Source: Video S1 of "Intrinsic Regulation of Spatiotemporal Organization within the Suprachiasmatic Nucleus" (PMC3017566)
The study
The authors culture slices of the suprachiasmatic nucleus (SCN), the central circadian pacemaker in the hypothalamus, from adult homozygous PERIOD2::luciferase knock-in mice. They image the light the slices give off for days and map the timing of the signal across the tissue.

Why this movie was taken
It shows the basic recording, with three consecutive coronal slices from one animal, cultured separately and imaged in the same experiment. Brightness (white on black) is bioluminescence from the PER2::LUC clock-protein reporter, with luciferin in the medium; there is no second marker. The three panels are most likely rostral, central and caudal SCN from left to right (caption order; no printed labels). Each slice contains two lobes. Coronal slices were normally 125 µm thick, imaged through a 10× objective at 37°C. One frame is 30 min, over about 4 days; no clock or scale bar is printed. The caption does not say whether this animal came from a 12 h light:12 h dark cycle or constant darkness.

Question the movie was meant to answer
How does PER2::LUC signal change over time in each slice, and how does its timing compare between slices and between parts of one slice?

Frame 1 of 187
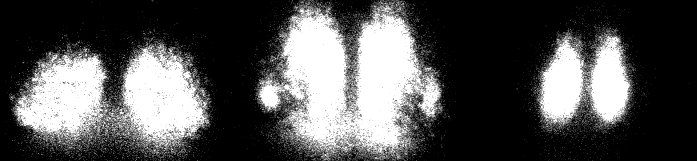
The cells of all three slices hold abundant PER2::LUC at the start, so the paired lobes of the SCN glow strongly in each. SCN neurons are known to keep time through a feedback loop: CLOCK and BMAL1 drive *Per* and *Cry* transcription, PER and CRY proteins build up and repress it, and their degradation lets the roughly 24 h cycle restart. Because luciferase is fused to PER2, light tracks the abundance of the clock protein itself. Neuropeptides such as VIP, together with GABA and other signals, couple the cells, while known core and shell populations can peak at different times. Cutting the nucleus into separately cultured slices breaks rostrocaudal communication but spares local circuits, so the recording can ask whether each level cycles by itself and in what order its regions peak.

Here the lobes flank a dimmer midline, probably the third ventricle, and the diffuse glow beneath them is probably partly scattered light over the optic chiasm. The presumed central slice also has smaller PER2::LUC-positive patches beside its lobes, of unknown identity. Saturation hides any phase differences within the lobes, and one frame cannot show whether PER2 is rising, peaking or falling.

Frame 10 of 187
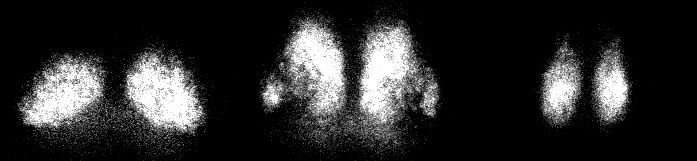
All three slices are losing PER2 together over these 4.5 h, so the recording began near or after a PER2 peak. The fall is steady rather than abrupt. From other work, the likely cause is that PER and CRY have shut down *Per2* transcription, while existing PER2 is phosphorylated by casein kinase 1 and sent to the proteasome (PMC11223080). A decline after slicing or a change in luciferin supply could also contribute; only a later rise will show that this is the clock.

The loss is uneven. In the presumed central slice, the dorsal tips and the ventral tissue fall to about a quarter of their starting signal and the lateral edges to about half, while the dorsomedial bodies of both lobes stay near saturation. The presumed caudal lobes likewise lose their dorsal tips and edges first. In the rostral lobes the dorsomedial margins lose about half of their signal while ventrolateral cells barely dim. This may reflect regional phase differences, but clipping means that cells starting with less PER2 would also appear to fade earlier. The ventral glow dims along with the lobes, consistent with scattered light.

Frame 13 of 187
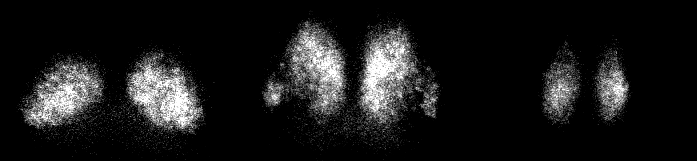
All three slices keep clearing PER2, and over these 1.5 h the presumed caudal SCN loses it most visibly. Its lobes go from saturated centres to a grainy, moderate signal, whereas many rostral and central cells stay near the top of the display range. Loss within a few hours fits what is known of PER2: once new synthesis falls, proteasomal turnover removes the existing pool. The caudal cells may be further into their falling phase, or they may simply have started with less PER2 and left saturation sooner.

In the central slice the dorsal tips, already largely depleted, now nearly empty, and the decline reaches much of the previously saturated dorsomedial tissue, leaving the brightest cells along the medial side. The lateral patches also dim, so their cells share the falling trend. The two caudal lobes differ: one keeps a brighter lateral cluster while its partner fades more evenly. This could be a small left–right phase difference, but a slightly tilted cut would also produce it.

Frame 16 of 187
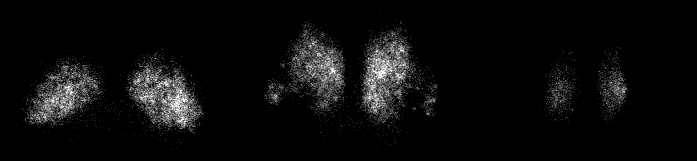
PER2 keeps draining from every lobe over this 1.5 h, and no region has begun to rise, so none of the three slices shows renewed PER2 accumulation yet. The presumed caudal SCN is the most depleted: only sparse signal remains, with the lateral cluster in one lobe outlasting the rest. Its low level alone does not place it closer to its trough than the other slices, because it may hold less reporter, and a display cutoff at the dark end could exaggerate the fractional loss.

Rostral and central cells have now mostly left saturation, so their continuing fall shows more directly that clearance is outpacing synthesis. In the central slice, one lobe fades fairly evenly while its partner keeps more PER2 along its medial side. The caudal slice has a similar imbalance on the same side of the image, so a slanted cut or uneven tissue health is as plausible as a left–right phase difference. The lateral patches and the ventral glow fade in parallel with the lobes; for the glow, this again fits scattered light.

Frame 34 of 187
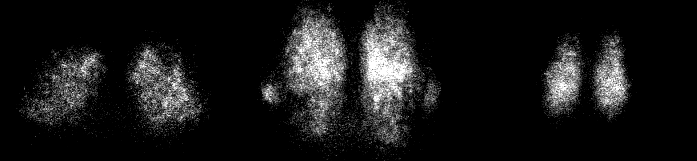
All three slices pass through their PER2 trough and start a new rise during these 9 h, so synthesis again outpaces clearance in each isolated level. The likely cause is that falling PER and CRY have released CLOCK–BMAL1 to drive *Per2*. Recovery in the same tissue argues against the earlier fall being only slicing damage or luciferin loss.

Central and caudal cells turn together, near frame 22. Central PER2 climbs most visibly in a mid-height band that never fully dimmed, while the dorsal tips and ventral tissue emerge from near darkness around it, so the band leads in level and not clearly in phase. Caudal cells, nearly dark until about frame 25, recover steeply. Rostral cells do not turn as one: their dorsomedial margins gain from about frames 25–26, whereas ventrolateral cells bottom there and gain clearly only from 27–28. The rostral lag of about 1 h therefore lies mainly in ventrolateral tissue, suggesting a phase gradient inside the slice. In rat coronal slices the *Per2* wave likewise spreads outward from a dorsomedial region (PMC9578605). The lateral patches recover too, so their cells probably cycle. Peak times must confirm this order.

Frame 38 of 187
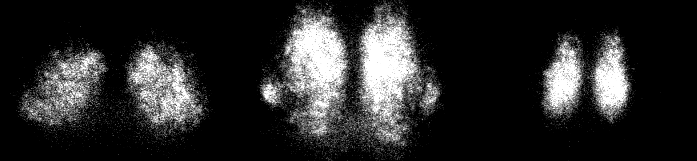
All three slices are now accumulating PER2 quickly. Over these 2 h synthesis clearly outpaces turnover, probably because CLOCK–BMAL1-driven *Per2* mRNA is being translated before PER–CRY repression takes hold.

The central slice fills from its established mid-height band. PER2 spreads into the dorsal lobe until most of it saturates, while ventral cells remain lower, although their signal nearly doubles. This widening could be a phase gradient between neighbouring cells, but cells with less PER2 would also reach the display limit later. One lobe whitens first and its partner nearly matches it about 1 h later, so any left–right difference is small.

Caudal cells climb as steeply, with the lobe bodies saturating before the dorsal tips. Rostral cells rise more modestly, and their ventrolateral tissue, the last to turn, still trails the dorsomedial margins; this fits a later phase, though a lower amplitude is not excluded. The lateral patches rise too, strengthening the case that their cells cycle. No region has yet visibly peaked.

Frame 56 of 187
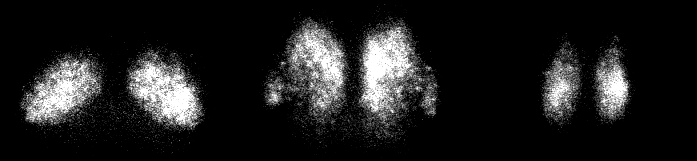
All three slices complete their PER2 rise and turn over within these 9 h, so each isolated level runs its own cycle. Accumulation crests near frame 44 in both the central and caudal SCN, then clearance wins, probably because PER–CRY has again repressed *Per2*. In both slices the dorsal tips crest first, near frame 42, and the lobe bodies near frame 45. The rostral slice crests near frame 47, about 1.3 h after the others. Since rostral tissue now saturates too, its lag looks like a later phase rather than low amplitude. Clipping blurs exact peaks and leaves central–caudal order unresolved.

That lag belongs to part of the rostral slice. Its dorsomedial margins crest near frames 43–44, with the central slice, while middle and ventrolateral cells crest near frames 48–49 and stay bright at frame 56, when the other slices have lost about half of their signal. This is a real phase gradient of roughly 2.5–3 h. Central lateral and ventral tissue again fades before a medial band. The lateral patches crest with the central lobes and fade along with the lateral tissue. One central lobe and one caudal lobe again outlast their partners, repeating the first decline; a stable difference in cut or reporter level could explain this.

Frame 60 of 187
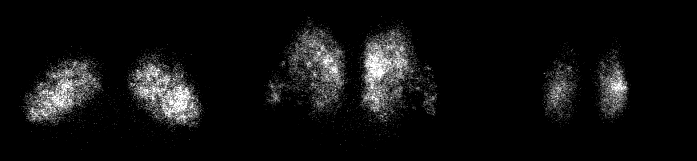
All three slices keep clearing PER2 over these 2 h, with no region turning upward, so turnover still exceeds synthesis, probably because PER–CRY repression persists. Caudal cells are again the most depleted: one lobe is sparse, and its partner retains mainly a lateral cluster. They are not ahead in phase, since central tissue passed its half-fall at the same time, near frames 55–56. The caudal state resembles that around frames 13–16, which suggests a cycle of roughly 22–24 h, though a change in amplitude would shift that estimate.

In the central slice, the PER2-rich tissue shrinks to a mid-height medial band, much stronger in one lobe, while lateral and ventral cells and the lateral patches dim around it. A similar mid-height band led the previous rise. Tissue that brightens first and fades last is not simply phase-shifted; it probably holds more PER2 or more reporting cells, so its late fading is weak evidence for a later phase.

Rostral cells now fall clearly too, but from a later start. Their ventrolateral cells still outlast dorsomedial ones, the reverse of the order in the rise, which keeps a true phase gradient plausible there.

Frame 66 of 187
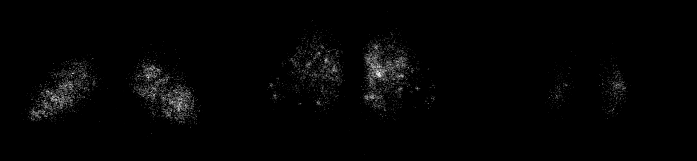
All three slices move close to their second PER2 trough over these 3 h. No region turns upward, so PER2 turnover still exceeds synthesis, probably with little new translation while PER–CRY repression lasts. Caudal cells are again the most depleted: one lobe has almost gone dark and its partner keeps a thin lateral remnant.

As the general signal drains from the central slice, compact foci emerge in the lobes and lateral patches. They hold their positions from frame to frame, so they are probably single cells or small clusters rather than photon noise. These cells may run later than their neighbours or simply hold more PER2. The strongest, at mid-height medially, lies in the band that never fully dimmed at the last trough, which favours higher baseline expression there.

Rostral cells lose PER2 in both dorsomedial and ventrolateral tissue. The ventrolateral lead narrows but persists in both lobes, as expected if later-phased cells are now falling too.

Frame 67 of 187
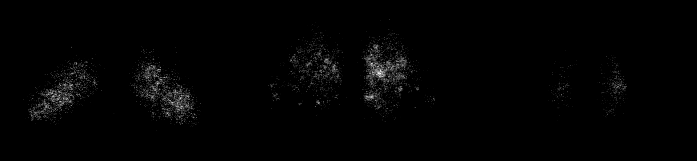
All three slices are still clearing PER2, so turnover continues to exceed synthesis everywhere and no trough has been reached. Over this half hour visible signal falls by about a fifth in the central slice, a quarter in the rostral slice and nearly a third in the caudal slice, where the dark cutoff exaggerates the loss. The mid-height medial band in the stronger central lobe, where the last rise stood out, dims with the rest. Central cells last bottomed near frame 22, so a continuing fall 22.5 h later means that this cycle is longer than that.

Caudal cells thin further toward darkness. Rostral cells dim in both dorsomedial and ventrolateral groups, as expected from their later phase. Several central foci, including the brightest medial one, keep their places, which supports their being cells or small clusters. The fine grain of the rostral lobes also keeps much of its pattern over several frames, so part of it is probably cells as well, overlaid with photon noise.

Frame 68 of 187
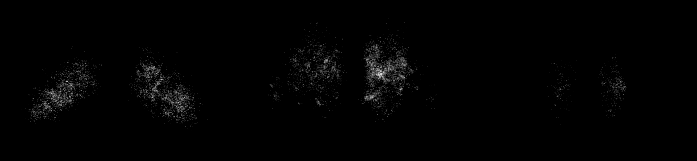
All three slices are still clearing PER2 over this half hour, but the central fall is slowing, to about 14% from about a fifth in the previous step. New synthesis is probably beginning to catch up with turnover there, so the central trough should be close. The mid-height medial band remains strongest in the same lobe and still dims slightly, so no new rise has begun. Caudal cells stay sparse, with the lateral remnant in one lobe persisting, and near the dark cutoff their exact minimum cannot be read.

Rostral cells lose about a quarter of their signal, so their clearance has not yet slowed, in keeping with a later phase. The ventrolateral group loses the larger fraction in both lobes, while the dorsomedial group is nearer to levelling off. A short chain of signal between the two groups in one lobe keeps roughly its place from frame to frame, so it may be a few cells with more PER2 rather than photon noise.

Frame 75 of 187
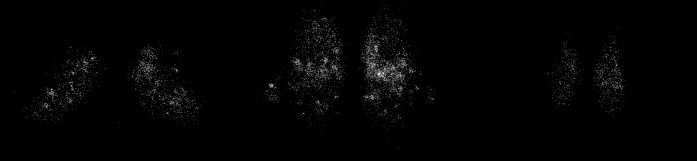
PER2 now turns upward in the central and caudal SCN, so a third accumulation phase is starting. Central tissue keeps thinning until about frame 70, then gains from frame 73; CLOCK–BMAL1 has probably escaped PER–CRY repression. The largest change is in dorsal tissue, which goes from nearly dark to evenly speckled while the mid-height foci hold their places. The band may therefore stand out because of its high baseline rather than because it leads. Caudal cells bottom around frame 70 and refill both lobes up to the dorsal tips, shrinking the left–right difference.

Rostral cells do not turn together: the ventrolateral group keeps losing PER2 until about frames 72–73 and then stays near its floor, while the dorsomedial group bottoms near frames 70–71 and strengthens in both lobes by frame 75. Different directions within one slice are better evidence for a phase gradient than uneven reporter level.

The central minimum near frames 70–71 comes 48 frames after the previous one, making the cycle about 24 h.

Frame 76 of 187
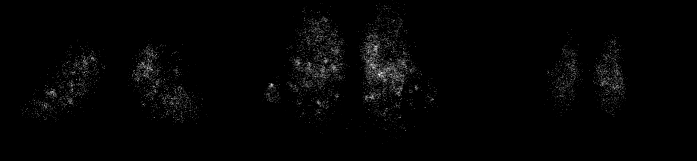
PER2 is now accumulating in all three slices, as expected once new synthesis outpaces turnover. Over this half hour signal gains about a quarter in the central and rostral slices and more than half in the caudal slice, which starts from very little above the dark cutoff. In the central slice, dorsal and medial tissue in both lobes fills, including the medial strip above the mid-height band in the stronger lobe. The foci keep their places, and the brightest one barely changes. The gain is therefore spread across many cells, probably because neighbours leave repression at similar times, rather than coming from a few strong reporters.

Caudal cells gain in both lobes and up to the dorsal tips. In the rostral slice, the dorsomedial groups of both lobes strengthen most, and ventrolateral cells begin to gain in one lobe while those of its partner stay flat. The rostral turn upward therefore travels from dorsomedial to ventrolateral tissue.

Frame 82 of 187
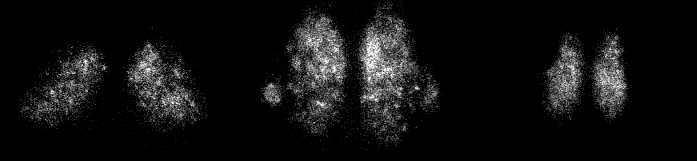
PER2 accumulation is now under way in all three slices and speeds up over these 3 h, as expected if CLOCK–BMAL1-driven *Per2* mRNA has built up and is being translated faster than PER2 is degraded. Rostral ventrolateral cells, the last group still low, gain clearly in both lobes from about frames 77–78 and reach about two thirds of the dorsomedial level by frame 82. With a minimum near frame 73, they turn about 1.5 h after central tissue and up to 2 h after their own dorsomedial margins, which strengthens the case for a phase gradient across the rostral lobes.

In the central slice, the dorsomedial strip of the stronger lobe gains most and overtakes the mid-height focus, which gains far less. That focus therefore probably has high baseline PER2 with a weak rhythm, or a later phase, rather than leading the rise. Ventral tissue fills more slowly around its persistent foci. Both caudal lobes rise steeply and nearly evenly, and the lateral patches climb for a third cycle, so their cells are very likely rhythmic. Most tissue is still below saturation, making these differences more trustworthy than those near the peaks.

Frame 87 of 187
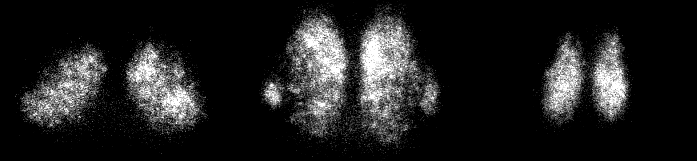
PER2 accumulation is in its fast phase in all three slices over these 2.5 h, with synthesis well ahead of turnover and no region clearly past its crest. In the central SCN, the dorsomedial strip of the stronger lobe fills first and now saturates, and dorsal tissue in the partner lobe follows. Ventral cells gain more slowly, either because they are later or because they make less PER2. The mid-height medial focus gains modestly while its neighbours catch up, which fits high baseline PER2 with a shallow rhythm better than a flat one.

Rostral ventrolateral cells, the last to turn, now match or exceed the dorsomedial margins. They climb faster from a later start, so brightness alone would misstate their phase. Caudal lobe bodies approach saturation ahead of the dorsal tips, as in the last cycle, and the lateral patches rise too.

About 24 h earlier, near frame 38, most dorsal central tissue was saturating. The central slice now holds about a third less signal, with lateral and ventral tissue reduced by about half, whereas the rostral slice is only about a tenth lower and the caudal about a fifth. The central rhythm is therefore losing amplitude, and a luciferin decline shared by all slices would not explain the difference; looser synchrony or weakening cells are possible.

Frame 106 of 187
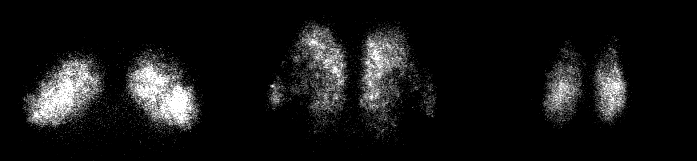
All three slices complete a third PER2 peak and turn over within these 9.5 h, probably because PER–CRY has again repressed *Per2* while degradation continues. Central PER2 crests near frame 92, caudal near 93 and rostral near 96. By frame 106 central and caudal tissue is well into decline while rostral lobes remain largely bright. Compared with the previous peaks, this gives cycles of about 24–25 h and preserves the rostral lag of 1.5–2 h, although clipping blurs the exact times.

The lag again depends on region: rostral dorsomedial margins crest near frames 91–92, with the central slice, and ventrolateral cells near frame 98. In the central slice, the dorsal tips crest first, near frames 88–89, and lateral and ventral tissue near frames 91–92, while medial tissue holds until about frame 94–95. These offsets of 1–3 h indicate an earlier phase in the tips and probably in lateral tissue, so low signal there during the rise need not have meant late timing. Medial foci re-emerge as the surrounding PER2 drains.

Caudal dorsal tips crest near frame 90, about 2 h before the lobe bodies, and one lobe outlasts its partner again. Rostral ventrolateral cells stay bright as dorsomedial edges dim, repeating the earlier gradient.

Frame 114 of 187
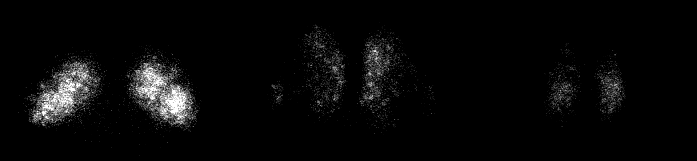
PER2 clearance outpaces synthesis in every slice over these 4 h, most likely because PER-CRY repression keeps new *Per2* message low while the proteasome removes existing protein. Central and caudal cells go from moderate signal to sparse speckle without any upturn. If the roughly 24 h cycle holds, their trough should fall near frames 118-119. Rostral cells are only now leaving saturation and still hold much more PER2. Their later phase explains only part of this: 24 h earlier, near frame 66, the rostral slice was nearly three times dimmer or more, so its PER2 is clearing less completely in this cycle.

As the central slice drains, its dorsal focus merges into the background by about frame 110, while the mid-height medial focus in the same lobe stays distinct until about frame 113 and is weak by 114. That focus therefore also cycles, with a higher baseline or a slightly later fall. The lateral patches nearly empty, in step with lateral central tissue.

In one rostral lobe, dimming tissue separates dorsomedial and ventrolateral groups, with the ventrolateral cells brightest. The partner lobe fades more evenly, so the gradient is less clear there. The caudal left–right difference narrows as both lobes near the dark cutoff.

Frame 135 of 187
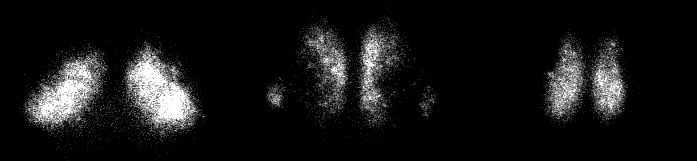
All three slices pass a third trough and enter a fourth PER2 rise over these 10.5 h. Central and caudal cells bottom around frames 117-121, as predicted, keeping the cycle near 24-25 h, and accumulate clearly from frame 125, probably as CLOCK-BMAL1 escapes PER-CRY repression again.

Rostral cells reach their minimum near frames 119–120 with about nine times more signal than at the last trough, when ventrolateral tissue emptied. Their cells may now be less synchronous, or PER2 synthesis may stay higher throughout the cycle. The slice lag shrinks to about half an hour on this rise, but the internal gradient remains: dorsomedial margins turn near frame 116 and ventrolateral cells near frame 121. Ventrolateral cells in one lobe saturate first, probably from the raised floor rather than an earlier phase.

The caudal dorsal tips, early to fade, begin refilling by frame 121 while the bodies stay low. That supports an earlier phase, so their late saturation in previous cycles probably reflected less reporter. Central lobes refill only along their dorsal and medial tissue. Lateral and ventral tissue, which reached moderate levels at frame 87, stays almost dark, so these cells have largely dropped out of the visible rhythm. The lateral patches beside them recover a fourth time, though weakly.

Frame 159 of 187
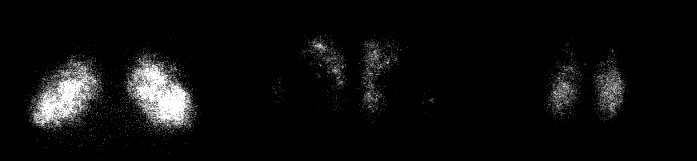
All three slices complete a fourth PER2 peak and turn over, probably as PER-CRY repression returns while degradation continues. Central PER2 crests near frame 141, caudal near 143 and rostral near 144–145, so the rostral lag is again about 1.5 h. By frame 159 central and caudal cells are well into decline, while rostral lobes have lost only about 30% of their signal. Cycles remain 24–25 h.

Caudal tissue is now mostly below saturation, which makes its order readable: the dorsal tips crest near frames 137–139 and then thin, while the bodies fill until about frame 144. This 2.5–3 h lead supports an earlier phase in the tips. One central lateral patch crests about 1 h before the lobes and its partner with them. Central ventral tissue, already faint, empties before the dorsal and medial cells.

The central peak is only a third of the previous one and the caudal about three quarters, yet rostral cells still saturate, so a common luciferin decline explains the damping poorly. Inside the central slice the medial strips keep over half of their previous peak while lateral tissue keeps under 5%. Desynchrony alone should flatten the rhythm around a steady mean; tissue that is dark at every phase points rather to falling PER2::LUC output or lost cells, although the dark cutoff exaggerates the contrast.

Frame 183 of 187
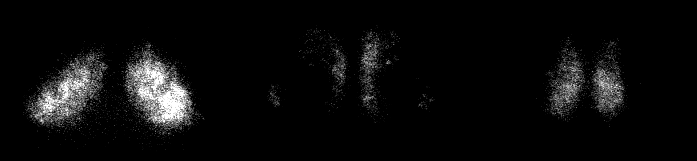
All three slices pass their fourth visible trough and begin a fifth PER2 rise over these 12 h, probably as CLOCK–BMAL1 again escapes PER–CRY repression. Central and caudal cells bottom around frames 169–170 and gain from about frame 175. Rostral PER2 reaches its minimum near frames 173–175 and climbs by 179–183, preserving a lag of about 2 h; central and caudal cycles are near 25 h. The rostral floor stays high, especially ventrolaterally in one lobe, so PER2 falls less completely there; weaker synchrony or higher baseline synthesis could explain this. The rostral dorsomedial margins again turn first, near frame 167, and refill visibly while ventrolateral cells bottom some 3 h later.

In the central slice, one lobe's dorsal focus keeps fading through frame 179 and has not recovered by 183, while its medial strip and the lateral patches rise. These opposite trends point to a later phase in that focus, or to cells that are losing their signal. Most ventrolateral central tissue remains nearly dark. Caudal cells refill both lobes, including the dorsal tips, nearly evenly, so the left–right imbalance seen during declines again shrinks on the rise.

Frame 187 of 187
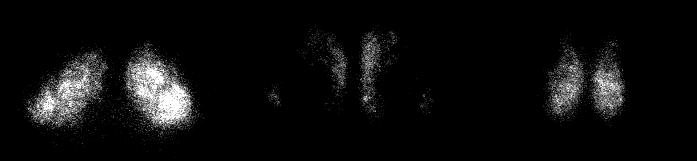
All three slices are still in their fifth PER2 rise when the recording ends, with synthesis modestly ahead of turnover. Caudal cells gain gradually through both lobe bodies over these 2 h, while the dorsal tips barely change. In the rostral slice, a ventrolateral cluster strengthens in the lobe that had been dimmer there, so the high ventrolateral signal is no longer confined to one lobe. Its partner is too near saturation to read timing.

Central medial strips fill only slightly, and the lateral patches stay within flicker. At a similar stage, about 8 h after earlier troughs, near frames 38 and 87, dorsal central tissue was saturating or close to it; now it is far below that. The central rhythm is therefore damped, although its timing persists: troughs near frames 22, 70, 119 and 170 give about 24–25 h. Averaged over whole cycles, central signal falls to about a fifth from the first full cycle to the third, whereas rostral signal does not fall. Desynchrony alone would leave the average roughly unchanged, so weakening reporter output or cell loss probably contributes in the central slice. In the rostral slice, a raised floor without a lower mean fits looser synchrony or higher baseline synthesis.

Each isolated level thus sustains its own cycle, with the rostral slice later by 1–2 h; the fifth peak is not recorded.

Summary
SCN cells keep time through a feedback loop: CLOCK–BMAL1 drives *Per* and *Cry*, then PER–CRY represses that drive until it is degraded. Only PER2 abundance is seen here; the other steps are known from other work. All three isolated slices begin PER2-rich and lose it together, yet later recoveries show that this was the clock rather than slicing damage. Central PER2 reaches troughs near 10.5, 34.5, 59 and 84.5 h, with recorded peaks near 21.5, 45.5 and 70 h, giving cycles of about 24–25 h. Caudal tissue stays within 1 h of it. The rostral slice usually runs 1–2 h later, less around 60 h, and most of that lag lies in its middle and ventrolateral tissue. Lateral patches beside the central lobes cycle too, close to central timing. Over the days, central PER2 peaks fall steeply, lateral and ventral central tissue almost drops out by the fourth peak, and the final rise is largely confined to medial strips. Rostral cells still saturate at the fourth peak, but from the third trough on their PER2 no longer empties. The recording ends at 93 h, during a fifth rise.

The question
Largely answered for this animal. PER2::LUC rises and falls about every 24–25 h in each separate slice, so no level needs the others to cycle. Rostral tissue peaks 1–2 h after central in all three recorded peaks. Central and caudal slices peak within 1 h, with no consistent order. Within slices, phase differs repeatably: rostral dorsomedial margins peak with the central slice and about 3 h before ventrolateral cells (frames 44 and 49, 92 and 98, 140 and 145), and dorsal tips lead the caudal bodies by 1–3 h. A central lateral lead over medial tissue is smaller, about 1 h, and less certain. Other work agrees in part: mouse anterior slices peaked slightly after central ones, though posterior slices led clearly (PMC9543151), and in rat the wave runs caudal to rostral and medial to lateral (PMC9578605). Saturation blurs exact peaks, and uneven reporter level can mimic phase. One animal of unstated lighting history cannot establish a general map, and panel identities are presumed.

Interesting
1. Damping takes opposite forms in two slices. From the first full cycle to the third, average central signal falls to about a fifth, whereas the rostral average does not fall while its trough rises about ninefold. Desynchrony should flatten a rhythm around a steady mean, so the central loss probably includes weaker reporter output or lost cells, while looser synchrony or higher baseline synthesis fits the rostral slice. In the paper's horizontal slice, the broad lateral lobes at one end, presumably rostral, also run about 1 h late and keep a rising floor, so isolating the rostral level is probably not the cause. The difference is clear, its cause uncertain. Single-cell tracking with unclipped data would separate lost synchrony from lost amplitude; fresh luciferin and a viability stain would test supply and health.

2. The lateral patches recover every cycle. They may be clock cells outside the main SCN, or displaced SCN cells. Their early fading is mostly matched by a late rise, as expected of dimmer tissue, and only one patch crests clearly early, by about 1 h at the fourth peak. I am confident that they cycle, but not of their identity. Neuropeptide staining after imaging would identify them; cutting them away from the lobes would test for independent rhythms.

3. One caudal lobe outlasts its partner in several declines, by up to half an hour, yet the two peak together and nearly match during rises. A true phase delay is therefore unlikely; more reporter in a lateral cluster, a tilted cut and clipping could produce it. Normalised phase maps from several animals, with slice orientation recorded, would test this.

